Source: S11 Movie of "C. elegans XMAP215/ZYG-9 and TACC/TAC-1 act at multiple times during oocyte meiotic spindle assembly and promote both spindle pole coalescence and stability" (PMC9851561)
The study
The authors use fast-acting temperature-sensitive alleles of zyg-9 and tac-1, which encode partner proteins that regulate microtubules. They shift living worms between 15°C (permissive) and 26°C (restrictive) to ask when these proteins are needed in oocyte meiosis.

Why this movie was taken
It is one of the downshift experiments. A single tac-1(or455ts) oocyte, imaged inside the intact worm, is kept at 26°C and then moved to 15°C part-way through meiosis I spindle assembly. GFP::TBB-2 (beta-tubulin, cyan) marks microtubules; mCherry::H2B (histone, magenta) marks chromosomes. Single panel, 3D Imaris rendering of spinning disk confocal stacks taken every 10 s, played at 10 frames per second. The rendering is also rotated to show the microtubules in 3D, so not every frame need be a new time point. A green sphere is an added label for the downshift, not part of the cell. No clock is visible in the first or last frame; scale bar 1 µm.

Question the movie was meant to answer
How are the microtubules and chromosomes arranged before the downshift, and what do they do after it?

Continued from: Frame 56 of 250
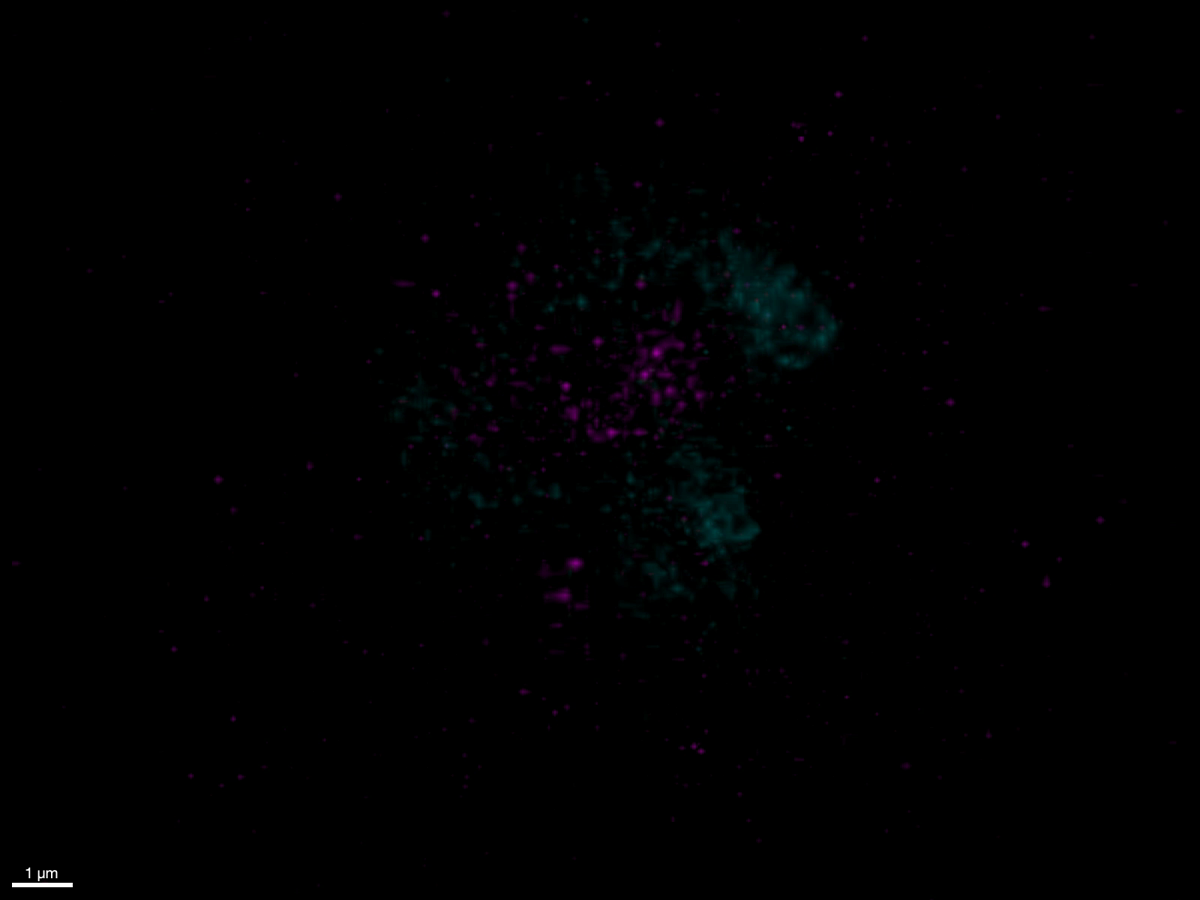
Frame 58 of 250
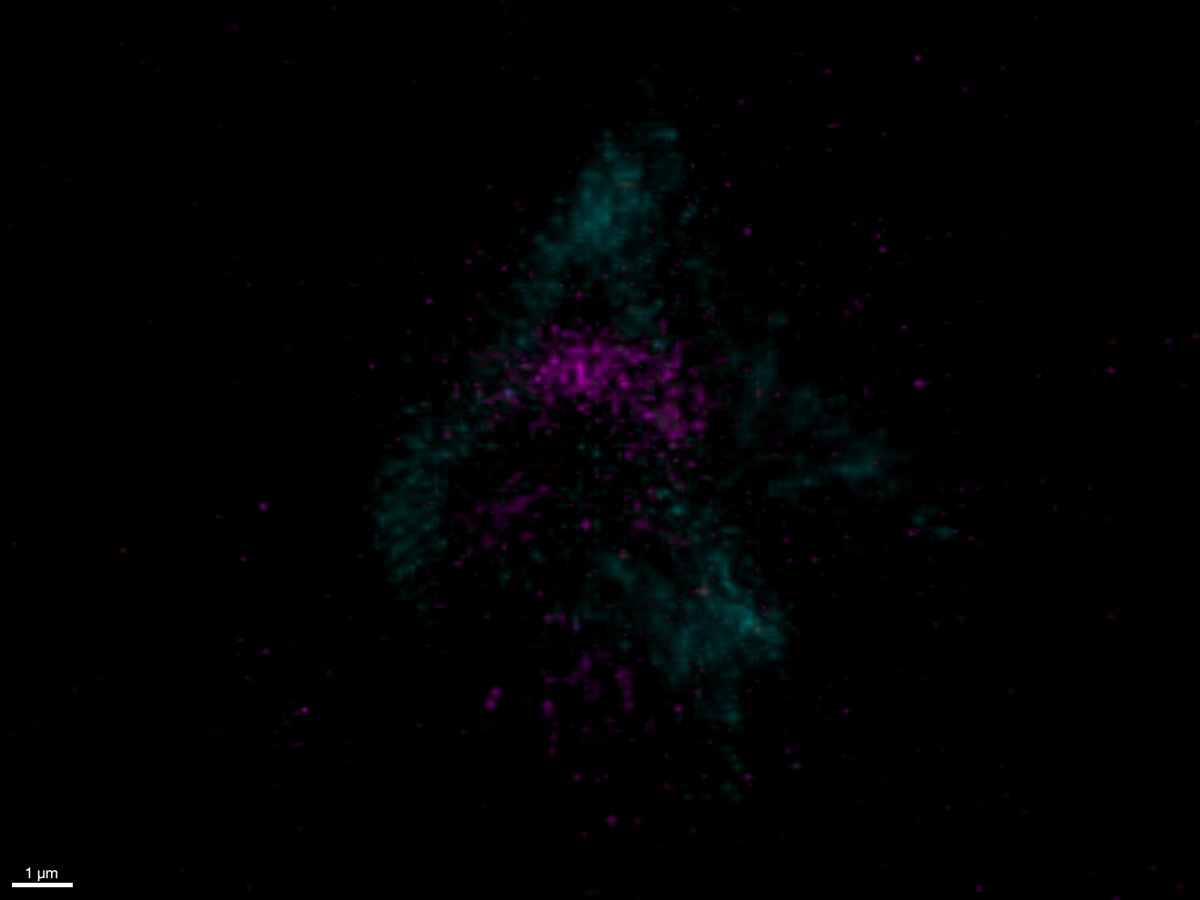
The oocyte has kept its cage and its chromosomes through the dim spell. Tubulin and H2B stay near the limit of detection for one more step, then both return a frame later. Microtubules might regrow in about 10–20 s, if these are consecutive stacks, but histones could not leave and rejoin the bivalents that fast. The recovery therefore supports my view that signal was lost to oocyte movement or imaging, not depolymerisation.

Tubulin reappears as four diffuse masses around the chromosomes: one beyond the main H2B group, one along each flank and one opposite. Together they span roughly 9–10 µm, like the earlier shell. The main H2B group forms a curved band that could pass for a metaphase plate, but it probably contains several unresolved bivalents, and weaker H2B groups lie well outside it. Microtubules thus still surround the bivalents from several sides without two focused poles. There is no downshift label, so TAC-1 is presumably still inactive.

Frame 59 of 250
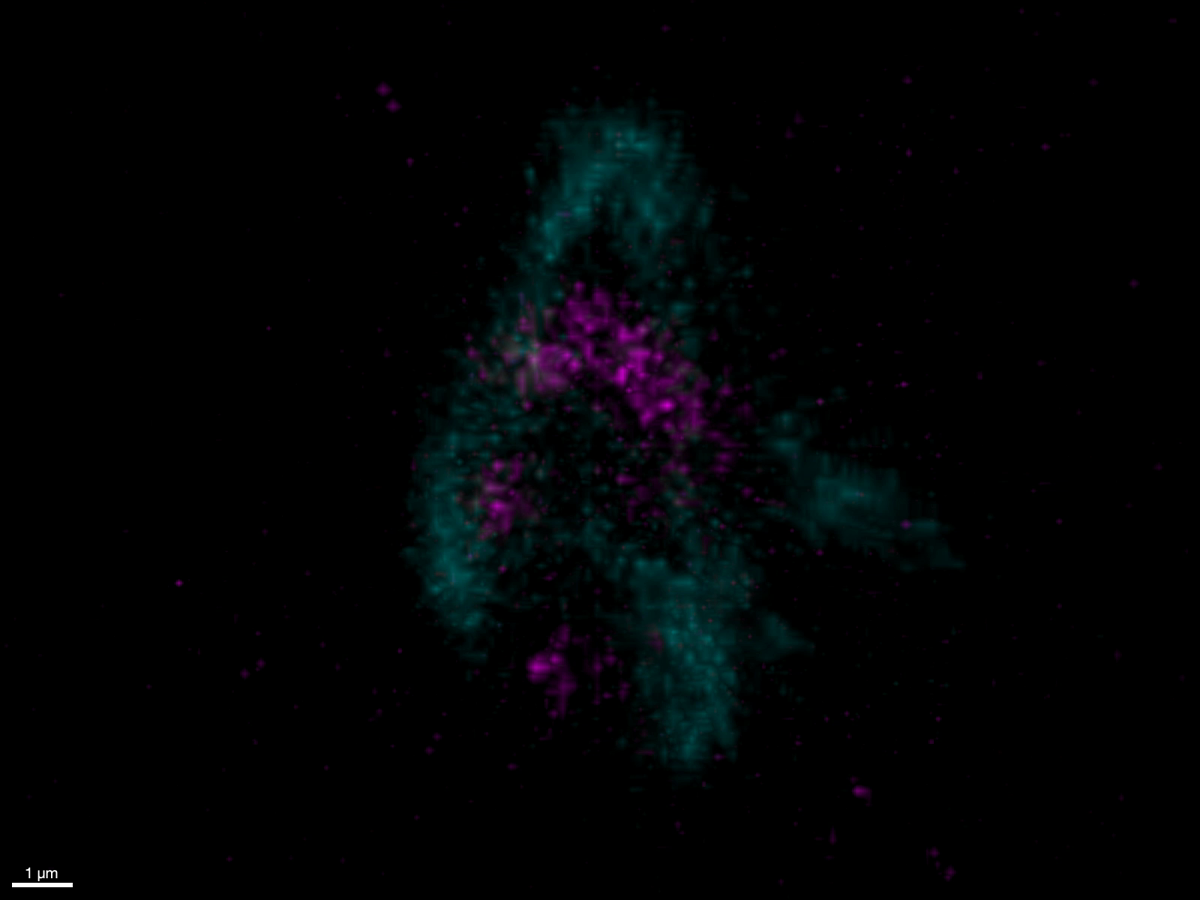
The oocyte still keeps its microtubules in an open cage around scattered bivalents, with only modest changes since the last frame. The same four tubulin regions and the same outlying H2B groups recur in nearly the same places, so the layout is probably real rather than a product of the dim signal. Faint tubulin now links the arched cap to one flank, so the four "diffuse masses" of my last note are better read as denser parts of one broken shell.

The main H2B band now looks like a bent chain, with a compact part beside the flank tubulin and a longer arm slanting across the interior. This supports several bivalents rather than a metaphase plate. The tubulin opposite the cap has become a longer column, but it is broad, not focused like a pole. Small shifts or stretching of the oocyte could explain these changes without new microtubule growth. No downshift label is present, so TAC-1 is presumably still inactive.

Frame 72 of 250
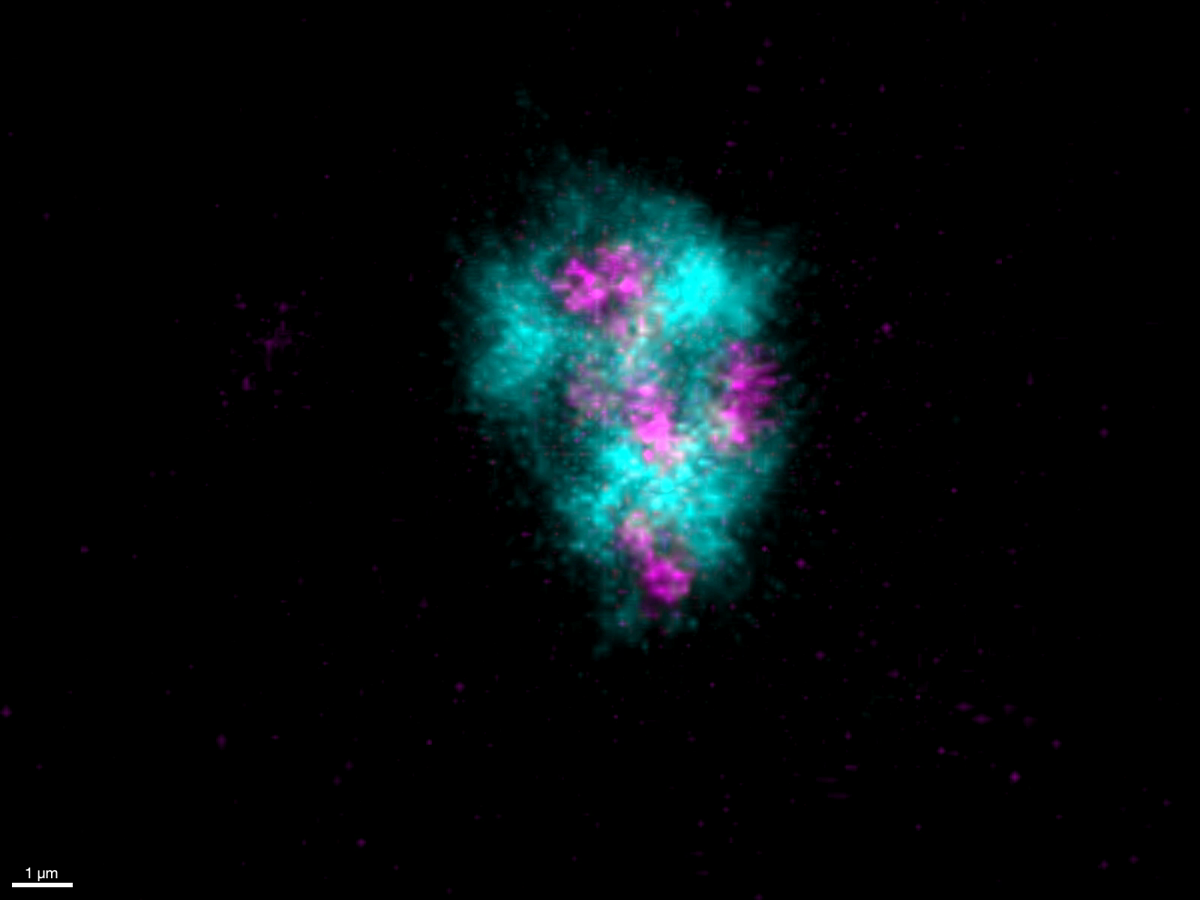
The oocyte is drawing its open cage into a compact, multipolar-looking assembly, still without two poles. The cage is first squeezed narrow, with two long tubulin prongs flanking a file of bivalents. It then opens into irregular lobes with the bivalents fanned out among them, and finally rounds up. Tubulin contracts from a broken shell about 9–11 µm across to a mass about 8 by 6 µm. Most of that contraction comes in roughly the first minute, if frames are consecutive stacks. The squeeze and recoil are probably the oocyte being deformed as it is ovulated, so part of the shrinkage may be relief from stretching. The changed layout, with bivalents now embedded among microtubules and the hollow filled, still suggests real reorganisation. In normal oocytes, too, the cage gives way to a multipolar network.

Tubulin is now concentrated in about three regions, two flanking the upper bivalents and one broad one between the lower bivalents. These are probably bundled or partly gathered microtubules, not mature poles. The H2B masses are closer together but remain staggered, with no plate.

Tubulin and H2B brighten together, about threefold over the interval, so the brightening does not show microtubule growth. With no downshift label, this presumably occurs without TAC-1 function.

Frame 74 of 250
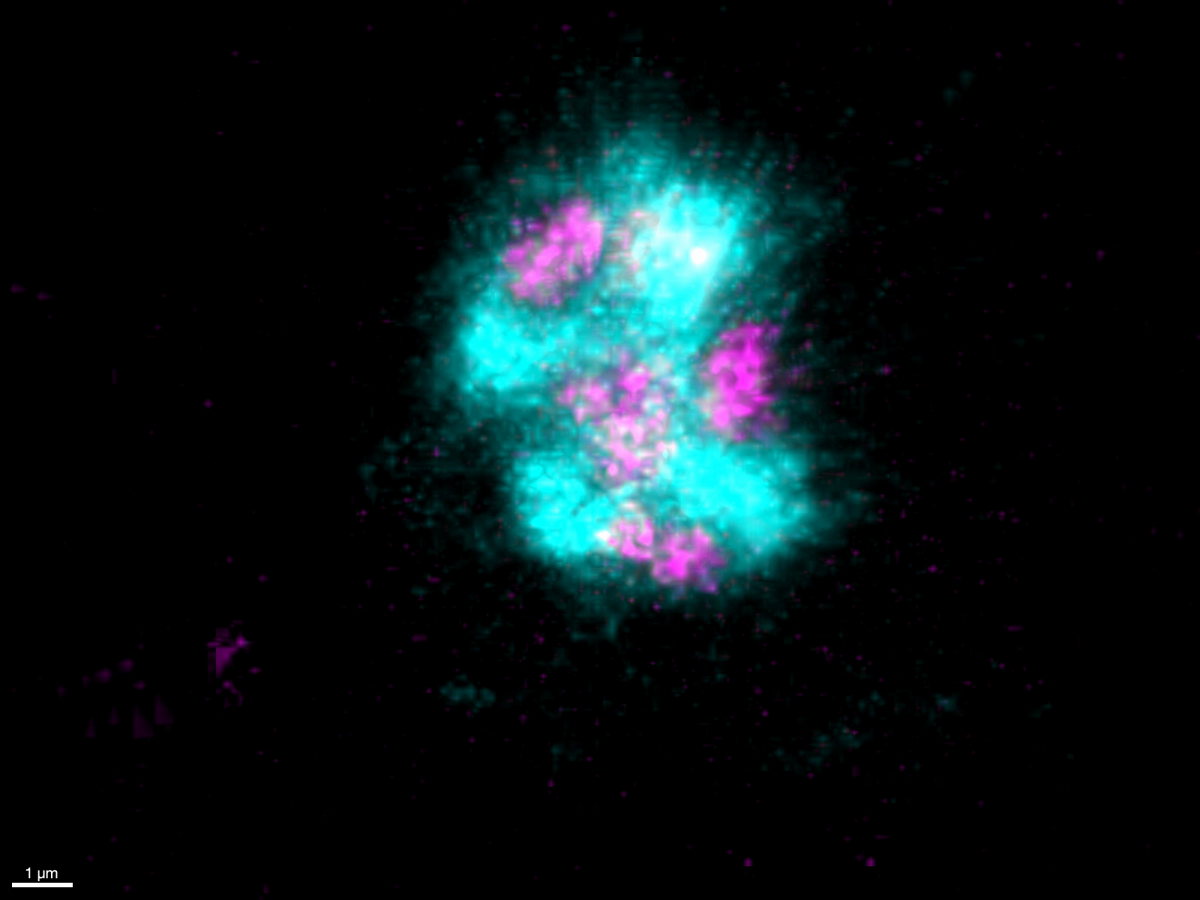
The oocyte is resolving its compact assembly into a clearer multipolar arrangement, with microtubules concentrated in about four dense masses. The broad lower tubulin region of my last note becomes two lobes, one on each side of the lowest bivalent, and the gap between them widens over two steps. It may have been two unresolved regions all along. The upper pair persists.

H2B lies mostly between neighbouring masses: one bivalent between the upper two, another on the flank between upper and lower masses, one between the lower two, and an unresolved group in the centre. Faint H2B also overlaps one upper mass. Such competing attachments would probably pull bivalents toward different sites instead of one plate, though no fibres are resolved.

The assembly is not shrinking further. Part of the sharper tubulin pattern may come from better focus or a tilt of the oocyte, as H2B brightens too. No downshift label is present, so bundling into several regions presumably proceeds without TAC-1.

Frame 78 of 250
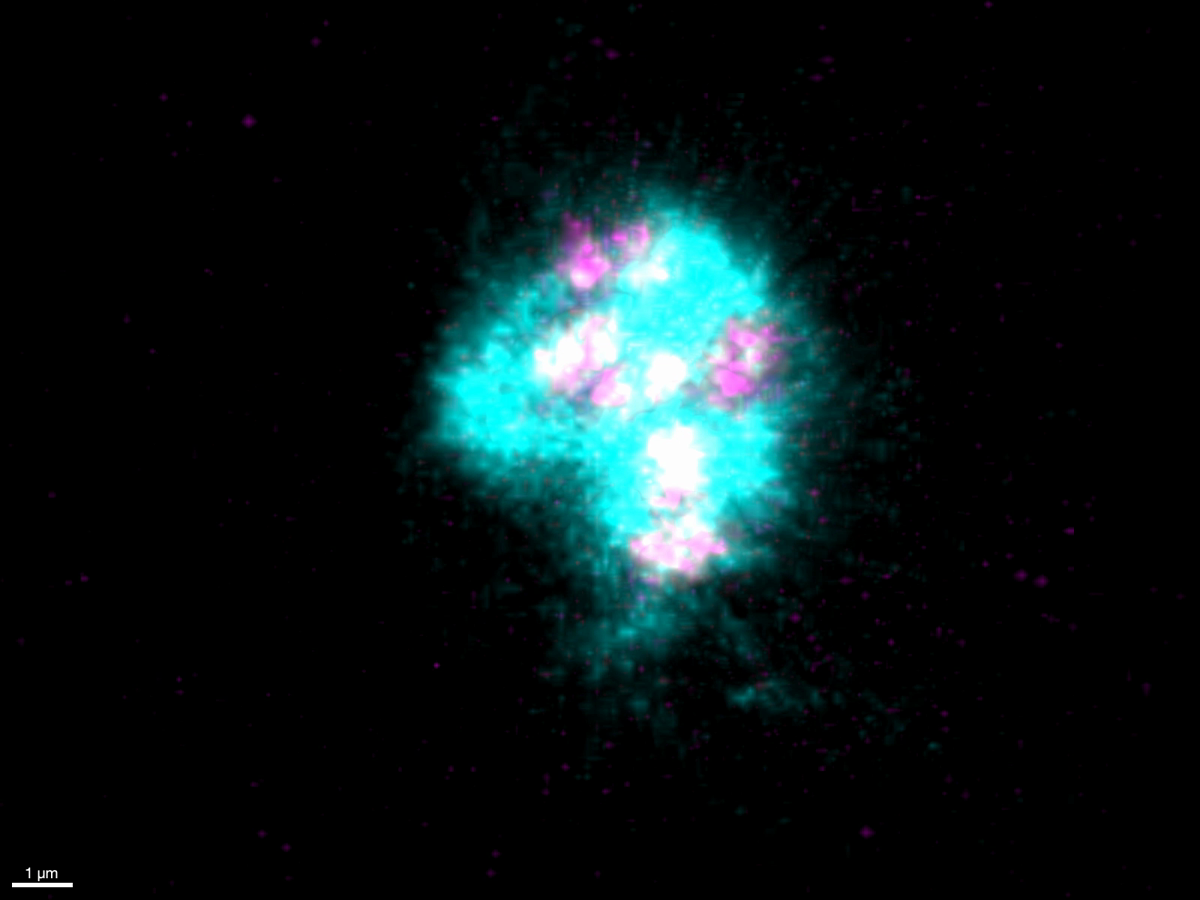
The oocyte is gathering its microtubules further, from four dense masses to about three, but still not into two poles. The two lower lobes close their gap, mostly in one step and then more gradually, and become one mass about 3 µm wide where the pair had spanned about 5 µm. This weakens my last note's idea that those regions were separating. Coalescence by bundling and crosslinking motors is plausible, but so fast a first step could partly be the oocyte tilting. The two upper masses remain, broader and joined across the centre.

H2B now resolves into about six masses, matching six bivalents. Two lie along the lower tubulin mass, one at its outer tip; the rest are spread among the upper regions, with no plate. The single bivalent I placed between the upper masses may have been two overlapping. H2B and tubulin overlap more, so chromosomes are probably embedded among microtubules, although brighter signal exaggerates this. No downshift label is present, so this partial coalescence presumably occurs without TAC-1.

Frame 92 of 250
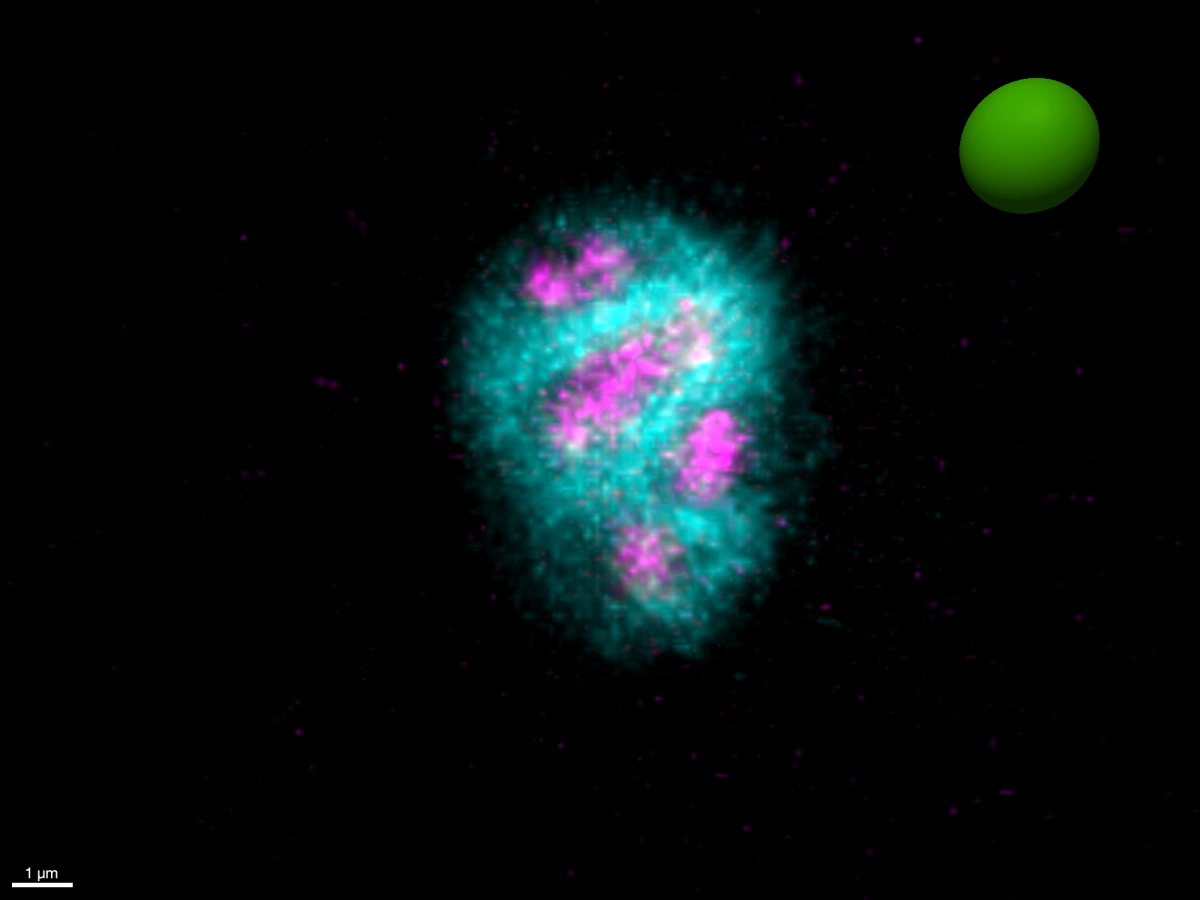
The oocyte is moved to 15°C at the start of this interval, as the downshift label shows, and over the next two minutes or so it loses its separate dense microtubule masses. Three masses persist for the first few steps after the shift. They then blend, leaving a rounder, more even assembly about 6 by 8 µm, still without two poles. A last dense region below the central chromosomes fades later, so the three-mass state in my last note was not a stable step toward two poles.

Tubulin and H2B dim together, each by about a third and largely in the same steps. The dimming is therefore mostly depth or optics and does not by itself show microtubule loss. The loss of distinct masses is a change of pattern and is the firmer finding. Restored TAC-1 may be loosening or redistributing bundles, but cooling itself also slows polymerisation, and this movie cannot separate them.

Several bivalents now appear as a slanted bar about 3 µm long, with tubulin bands alongside it. This may be early partial alignment, or a tilt that lines up bivalents in projection. H2B groups remain outside it at both ends and on one flank, so congression is incomplete.

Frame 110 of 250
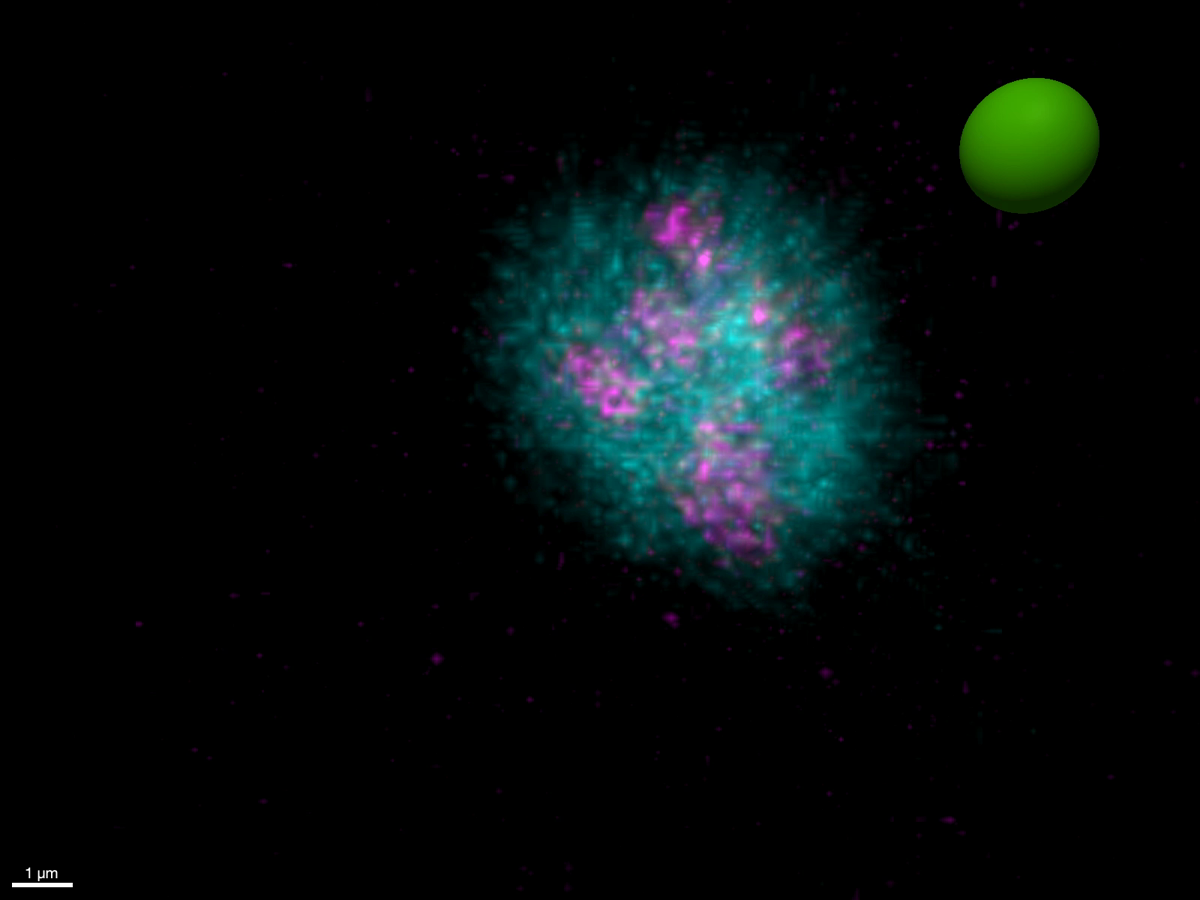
The oocyte keeps its bivalents scattered within a diffuse, rounded microtubule mass, and cooling has not yet produced two poles. The slanted bar of H2B in my last note persists briefly, then gives way to separate masses, so it was a transient or projected line-up and not the start of a metaphase plate. About six masses can then be followed: one at the top, one on each flank, one central and two below. The lower two finally overlap, which may be only a tilt.

Tubulin concentrates briefly among the upper bivalents, then spreads into a fairly even meshwork about 7 µm across. H2B brightens and fades at the same times, so part of this is probably depth or focus, but the loss of distinct dense regions persists. The old bundles have probably loosened, leaving microtubules without a dominant axis. Restored TAC-1 may be permitting a fresh start, though cooling alone could also weaken bundles. If frames are consecutive stacks, this interval lasts about 3 min.

